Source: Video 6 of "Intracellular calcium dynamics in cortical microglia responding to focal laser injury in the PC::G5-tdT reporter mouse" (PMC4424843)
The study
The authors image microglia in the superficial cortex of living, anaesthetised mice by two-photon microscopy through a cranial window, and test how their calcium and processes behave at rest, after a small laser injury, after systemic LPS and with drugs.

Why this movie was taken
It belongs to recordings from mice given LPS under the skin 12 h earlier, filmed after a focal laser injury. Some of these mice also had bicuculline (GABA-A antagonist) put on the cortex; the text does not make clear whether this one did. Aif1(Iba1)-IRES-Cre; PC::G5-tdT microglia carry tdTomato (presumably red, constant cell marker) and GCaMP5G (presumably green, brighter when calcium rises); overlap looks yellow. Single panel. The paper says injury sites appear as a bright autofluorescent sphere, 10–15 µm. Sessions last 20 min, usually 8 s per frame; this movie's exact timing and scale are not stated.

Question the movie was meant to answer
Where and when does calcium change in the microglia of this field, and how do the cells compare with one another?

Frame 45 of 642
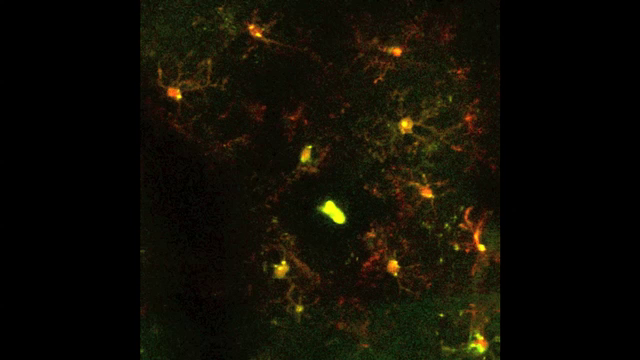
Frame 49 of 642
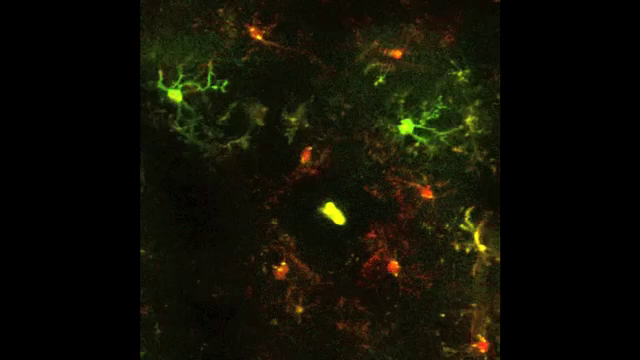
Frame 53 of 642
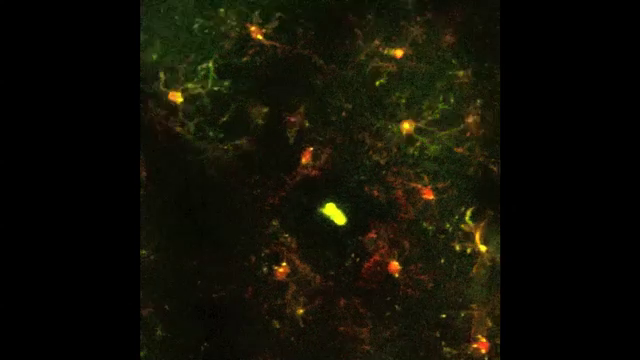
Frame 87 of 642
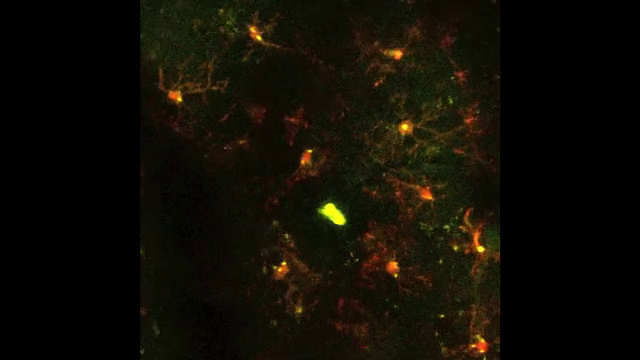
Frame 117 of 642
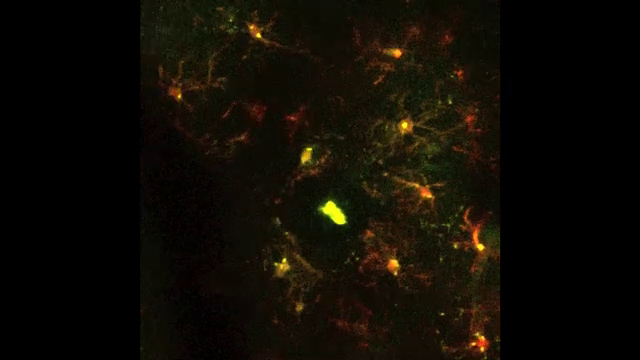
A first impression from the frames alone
Wound-side microglia lose calcium as the rest of the field gains it. Seen: wound-side somata are GCaMP5G-rich before both events (to 45; 110-129) and shift to tdTomato-dominated at 49 and 131, while upper-left and upper-right cells shift the opposite way. The above-left soma is read close in time to lit cells. Inference: depolarisation by potassium released in a burst could reduce the driving force for calcium entry, or both could follow a common inhibitory or purinergic signal. One soma begins to fall before the edge in the second event, so causality is open.

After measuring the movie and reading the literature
Wound-side microglia abruptly lose calcium during field-wide waves
In one LPS-treated mouse, immune cells around a tiny laser wound lost calcium signal within seconds of a field-wide wave (5 of 5 cells at the first wave, 4 of 5 at the second, some after a brief rise), while most cells farther away gained it.

Microglia bordering the laser wound start this LPS-primed recording with raised somatic GCaMP5G. Twice a green haze sweeps the field and distant microglia light up; at the same moments wound-side somata turn red. This is a real loss of green. In wave 1, 5 of 5 somata fall (three by 45-49%, the others by 30% and 20%) while tdTomato in the same pixels changes by 0 to -8%. In wave 2, 3 of 5 are below their starting level at first and 4 of 5 one scan later. Of eight other cells, five rise by more than 40% in each wave.

What is untested comes first: cause and mechanism. There are two waves, one wound and one animal, no frames before injury, no neuronal recording and no drug. The simple trigger story also met contrary evidence. The above-left soma is already down when scanned at or just before its local haze edge in wave 2 (z -4.5), and three somata dip weakly before the edge in wave 1. Loss is therefore locked to the events within about one 8 s scan, but the visible haze need not cause it. In wave 2, three of five cells rose before falling and one never went below its start, so the response can be biphasic.

The pattern is spatial but not a clean boundary. Segments within 91 px of the scar fall in 5 of 5 and 4 of 5 cases, yet a small cell at 103 px and the top cell at 193 px also fell in wave 1. A third wound-side hump, with no wave, decays over about 4-6 scans in three timeable cells rather than 1-2. Against specificity, one Video 2 cell dropped 26% within about 1.5 scans without a wave. Opposite signs in one frame and nearly stable red somata argue against focus or detector faults, although red dipped in the brightest risers.

Reduced calcium entry through potassium depolarisation is plausible, as is noradrenergic inhibition; a missed transient followed by desensitisation or store emptying is equally live.

Fig 4D prints the key frames, and the colour change is visible, but arrowheads, text and peak detection concern only rises. The nearest paper opened, PMC10849959, reports lower microglial calcium on waking, without a wound, a wave or opposite neighbours. Searches found no report of this loss. No other opened movie can test it: Video 8 has a wave but no raised wound-side somata, and Videos 2 and 3 have no wave.

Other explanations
1. Focus shift or motion. For: 1-1.5 px shift at wave 1; BL red falls about 10%; one 80-pixel segment near the wound loses 24% red. Against: red in AL, BR and R nearly unchanged while green falls 30-49%. Under 5%.
2. Detector sag, saturation or display scaling. For: red drops in the brightest risers, clipped pixels. Against: opposite signs in one frame, background green rises. The scar is saturated and so is a weak control. Under 3%.
3. Coincidence, injury calcium ending by itself. For: BR drifts down from about frame 15, pre-edge dips at wave 1, and a 26% drop in Video 2 without a wave. Against: 5 of 5 then 4 of 5 cells in step; slow decay of the third hump. About 12%.
4. Brief transient then undershoot in every cell, no separate inhibition. For: BR, R and BLs rise first in wave 2. Against: AL and BL show no rise in either wave at 8 s sampling, which could miss one. About 30%, compatible with wave-coupled loss.
5. Acid quenching of GCaMP5G near the wound. For: local, green-only, minute-scale. Against: in-scan rises in BR and BLs. About 7%, not testable here.

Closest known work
Nearest: PMC10849959 (Ma 2024, passages opened): microglial calcium falls at NREM-to-wake transitions and rises when noradrenaline receptors are blocked. Same direction and a possible mechanism; no wound, LPS, wave, or opposite response of neighbours in one field.
PMC4424843 (source, opened): same recording, reports the waves only as rises.
PMC5713335 (2017 review, passages opened): repeats synchronous rises; says nothing was published on microglial calcium in spreading depolarisation.
PMC7402678 (Umpierre 2020, passages opened): hyper- and hypoactivity raise process calcium after minutes; no abrupt somatic loss in the passages read.
PMC7798195 (Laprell 2021, passages opened): depolarising microglia slows chemotaxis, argued through less calcium entry.
PMC5783715 (THIK-1, abstract only).
Left as new: abrupt somatic calcium loss beside a wound, locked to a wave that lights cells farther out. Only open-access text was searched.

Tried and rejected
Motion/focus and gain artefacts rejected as the main cause. Prior brightness as sole predictor rejected by the upper-right cell, though it correlates. A strict mirror image rejected: 3 of 5 cells rose first in wave 2 and BLs never went below its start. A strict distance boundary rejected: BLs and the top cell fell beyond the first riser. Haze as proven trigger rejected. Late falls near 299 and 567 are ends of ordinary transients. Video 8 decreases rejected as motion pairs.

